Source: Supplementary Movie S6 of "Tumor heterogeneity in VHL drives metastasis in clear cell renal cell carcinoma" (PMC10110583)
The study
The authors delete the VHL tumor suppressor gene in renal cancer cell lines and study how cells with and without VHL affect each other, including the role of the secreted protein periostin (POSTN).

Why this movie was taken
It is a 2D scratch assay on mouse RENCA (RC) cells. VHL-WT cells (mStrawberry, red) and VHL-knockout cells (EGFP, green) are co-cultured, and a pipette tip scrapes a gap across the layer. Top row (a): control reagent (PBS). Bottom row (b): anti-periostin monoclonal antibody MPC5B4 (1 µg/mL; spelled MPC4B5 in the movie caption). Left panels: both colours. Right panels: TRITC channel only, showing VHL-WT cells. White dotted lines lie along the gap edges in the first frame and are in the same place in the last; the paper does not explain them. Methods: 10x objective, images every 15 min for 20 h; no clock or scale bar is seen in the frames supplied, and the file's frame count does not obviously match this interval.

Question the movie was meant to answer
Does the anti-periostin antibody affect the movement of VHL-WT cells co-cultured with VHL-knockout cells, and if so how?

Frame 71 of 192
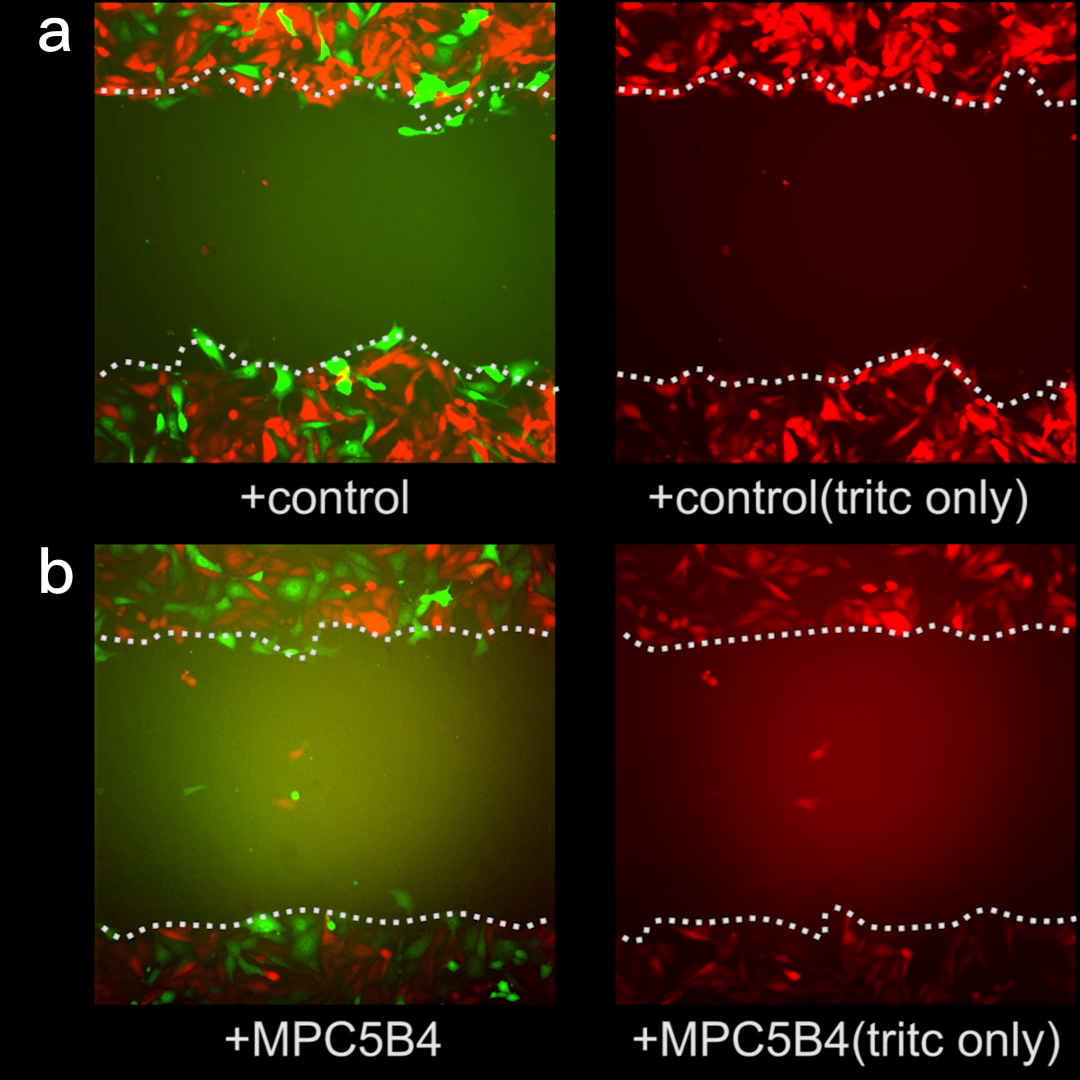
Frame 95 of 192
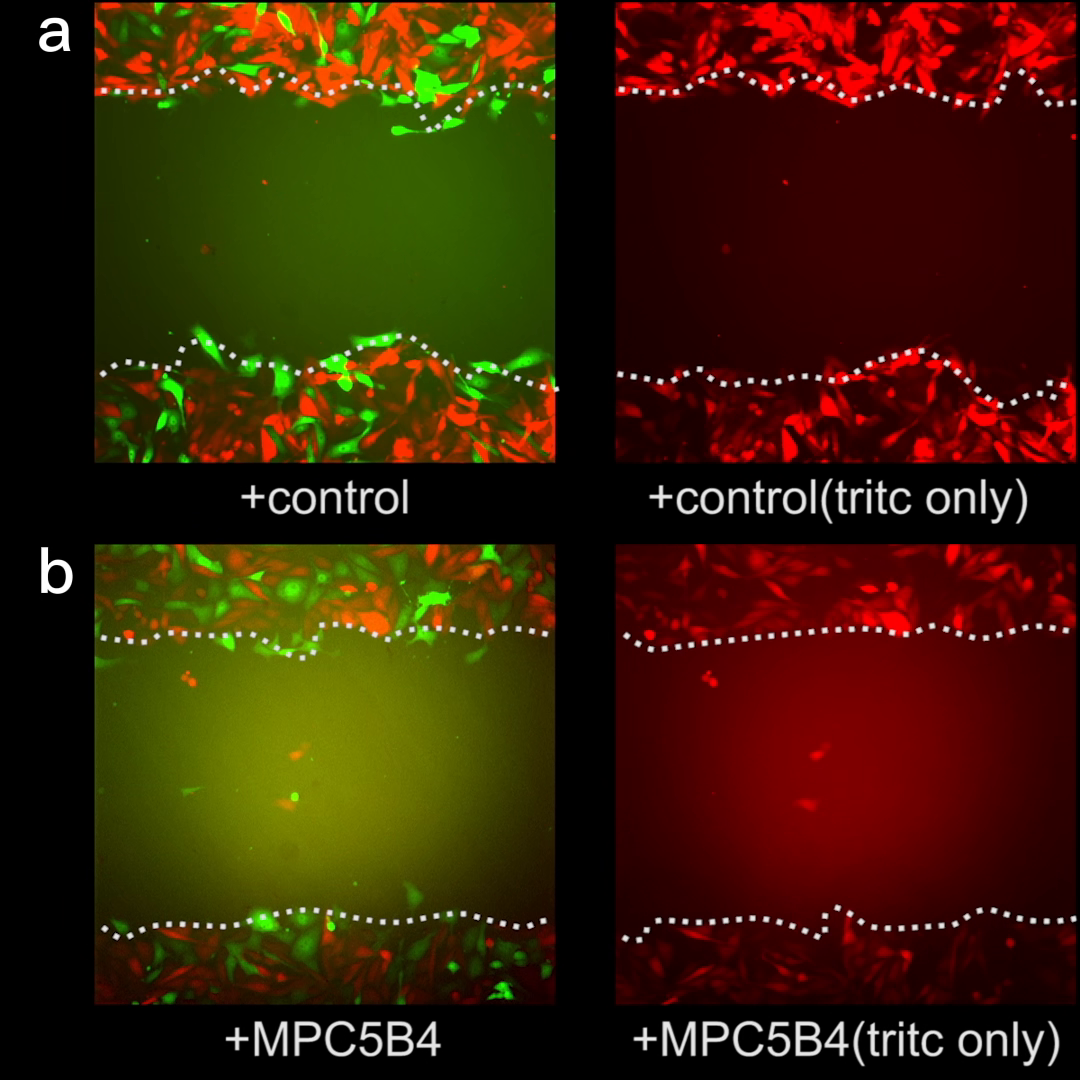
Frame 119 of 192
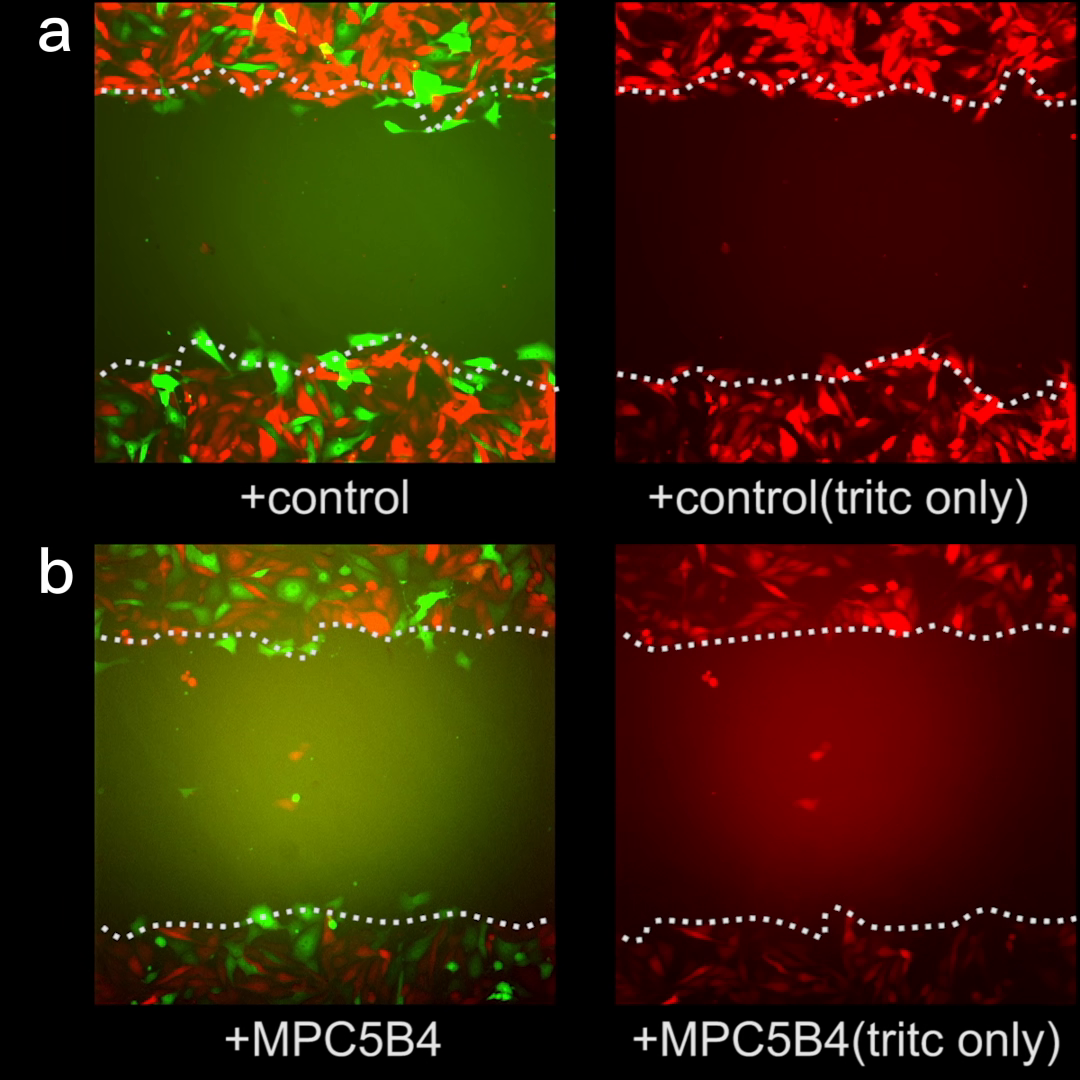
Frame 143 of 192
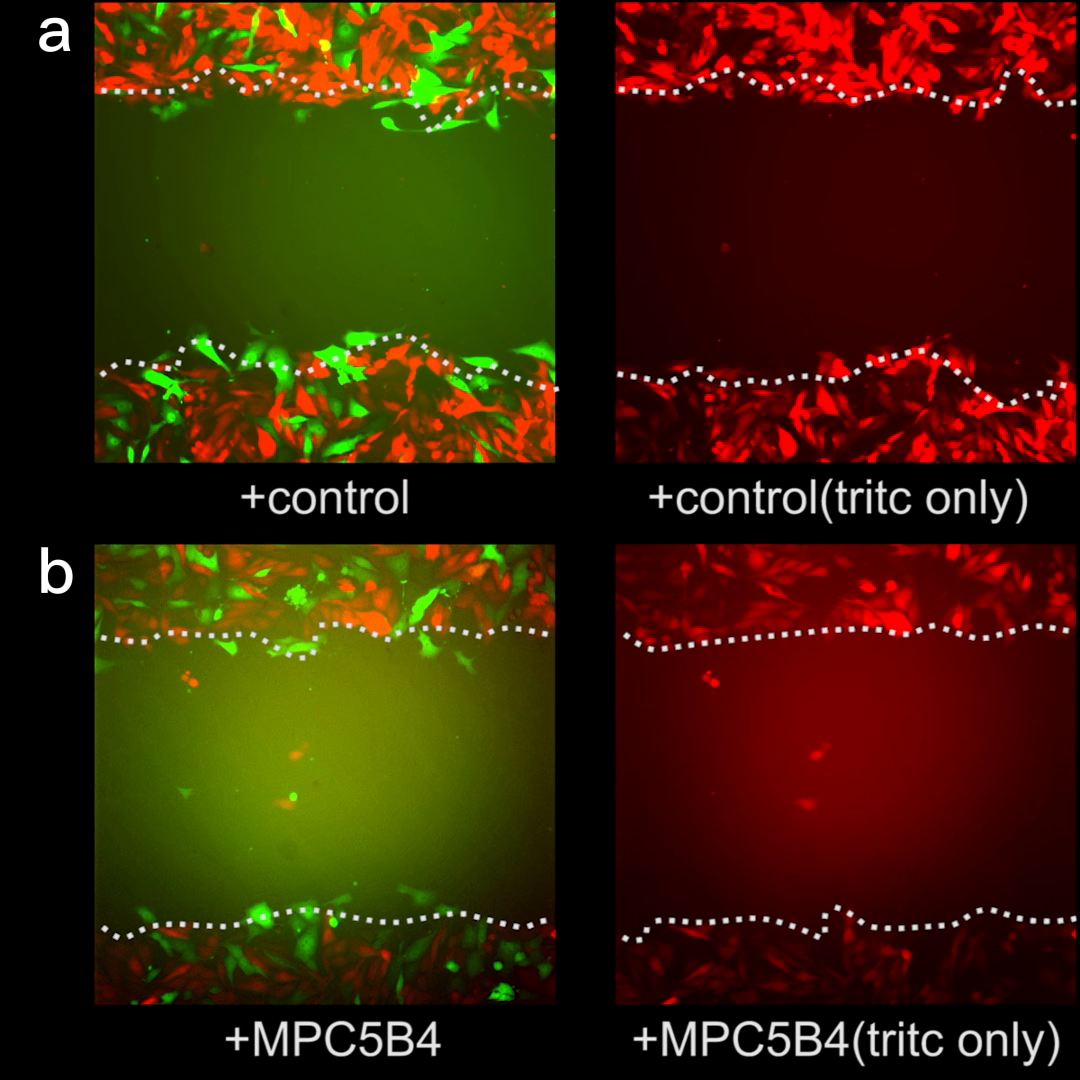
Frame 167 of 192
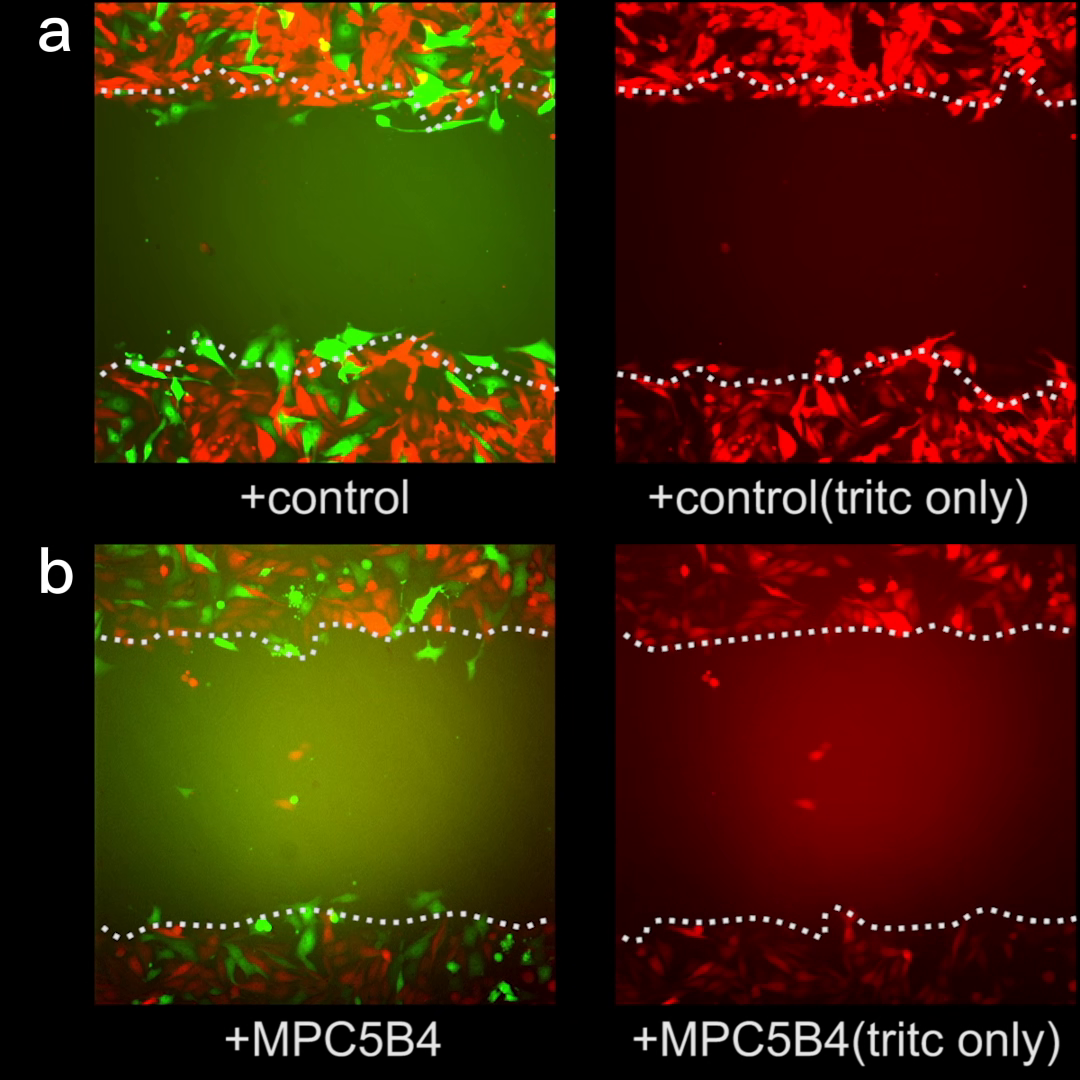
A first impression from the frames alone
A knockout cell leaves the tip of the bulge and WT cells take its place: possible local leader-follower exchange. Seen: at about frames 50-71 a knockout cell caps the bulge while WT cells lie just behind it as an arc parallel to the edge. From about frame 77 to 104 the knockout cell lengthens and shifts along one flank. WT cells are then exposed at the tip, reach the line by about 131-153, and push a pointed WT process past it by 159-192. Established: periostin is secreted into matrix, so a cell can leave adhesive or signalling material where it has been. Inference: WT cells may enter ground that a knockout cell has occupied or conditioned, which is more specific than a gain from soluble factor across the whole field. The knockout cell may also simply have been a physical block that moved away. This is one site.

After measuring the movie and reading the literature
Cell swap at one tip; no path-following shown
At one spot on the scratch edge, a cancer cell lacking the VHL gene slides aside while a normal neighbour pushes out next to it, and the movie gives no clear sign that the normal cell is following a path the first cell prepared.

The experiments that would decide the cause (periostin staining, POSTN-null partners in adequate number, matrix left after KO removal) are not in these movies. What follows is one event at one site.

The first reader saw a VHL-knockout (KO) cell leave the tip of a bulge in the control edge and wild-type (WT) cells replace it, and suggested that WT cells may enter ground the KO cell had conditioned.

The swap is real. With 81 distinct images over 20 h, a green cell caps the bulge from the first frame and slides left. KO pixels over the tip fall from 134 at 5 h to 38 at 7.5 h and none at 10 h, while WT pixels to its right rise from 16 to 75 and 127. The timing needs correction: faint WT processes reach the line by about 7-8 h, frames 61-82, during the withdrawal; frames 131-159 show the process thickening.

Does WT follow KO ground? At the base, partly: WT appears there within an hour or so of KO leaving, or while it is still there. Past the line, no: 0-1% of 167-211 WT pixels had been green, in a box chosen after looking. Over the window, WT ended on 61-63% of vacated pixels against 21-25% of never-covered ones, which favours following; but vacated ground lies closer to the WT layer. Matched for distance the difference is -0.10 to -0.15, and -0.06 to -0.11 over the whole margin, although the farthest margin bins still favour vacated ground.

Against shifted KO footprints, WT entry on KO ground was 0.41 versus 0.33 on this margin (p 0.15; p 0.09 beyond 5 px) and 0.29 versus 0.27 on the upper one. Strong planted following was detected; weak following might not be. In Movie S1 the upper margin gave p 0.01 at low green threshold, 0.09 and 0.19 at higher ones; the lower gave 0.08-0.25. Movie S5b, the POSTN-null mixture, has too few green cells to help; S5a shows a WT group advancing beside a KO cell by eye.

The paper shows this experiment in Fig. 5g as first and last images and a speed bar plot, and argues for soluble periostin. I found no mention of this exchange. Leaders emerging from outgrowths are known (PMC6110746), as is guidance by tracks left behind (PMC10431708).

I judge this an ordinary rearrangement of neighbours at a free edge, perhaps with the KO cell as a block that moved. Contact forces and a weak effect of conditioned ground remain possible and untested.

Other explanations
(1) Conditioned ground (periostin or membrane tracks left by the KO cell). For: quick replacement at the base, 61-63% unmatched occupancy, far margin bins, S1 upper margin (0.64 v 0.52, p 0.01 at green 25; p 0.09 and 0.19 at green 50 and 90). Against: process past the line on never-KO ground, distance-matched difference negative overall, this movie's two control margins not significant (lower p 0.09-0.33, upper p 0.26-0.49). Correlated local edge speed would give the S1 result too, and was not controlled. About 0.10.
(2) Direct mechanical or contact interaction (pull, push, repulsion). For: the two movements overlap in time at the same place. Against: none decisive; the KO drift starts before WT entry at 1.75 h. Not separable from plain rearrangement with one event. About 0.10.
(3) Artefact. Drift and dots do not explain the swap, as the image is stable; brightening and the merged colours explain why the WT process was noticed late. About 0.02 for the event.
Soluble periostin raising WT motility generally is compatible with the main explanation and is not tested here.

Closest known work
Nearest opened: PMC6110746 (opened in part), leaders emerge at a wound margin through follower mechanics and further leaders arise from existing outgrowths after about 3 h. Same: new front cells at an outgrowth. Differs: one cell type, no KO/WT swap. PMC10431708 (opened in part): fibroblasts leave beta5-integrin-dependent tracks that guide cancer cells; same as the reader's inference in kind, but tracks were imaged and cell types differ. PMC8176408 (opened in part): POSTN changes wound closure in RCC cells; no spatial test. PMC10110583 (opened in part): source; mean speed only. PMC8257581, PMC9091308: abstracts only, substrate memory and vesicle trails. What is left as new: one unreplicated instance of a VHL-KO and a WT cell exchanging place at a bulge.

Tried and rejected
Shuffle test (was a pixel KO-covered before WT?) with the KO footprint shifted along the flattened edge. S6a lower: p 0.14-0.33 over red thresholds, 0.15-0.28 over green, 0.09-0.18 beyond 5 px; S6a upper: 0.26-0.49; S1 lower 0.08-0.25; S1 upper 0.01-0.19, with 0.01 at three settings with green 25; S6b lower p 0.24-1.00 but only about 80 WT px, so no information. No multiple-test correction; shifts are few and autocorrelated. Positive control gave p 0.01 on all margins but planted a strong effect, so weak following could be missed. Distance-matched test added: overall negative, mixed by bin, no error bars. Never-KO counts in the nearest bulge bins are small (12-57 px). Automatic WT tip in a check jumped between cells, so a check onsets were used. My earlier statement that WT 'did not wait' for the KO cell was too strong: WT crosses the line during, not before, KO withdrawal.

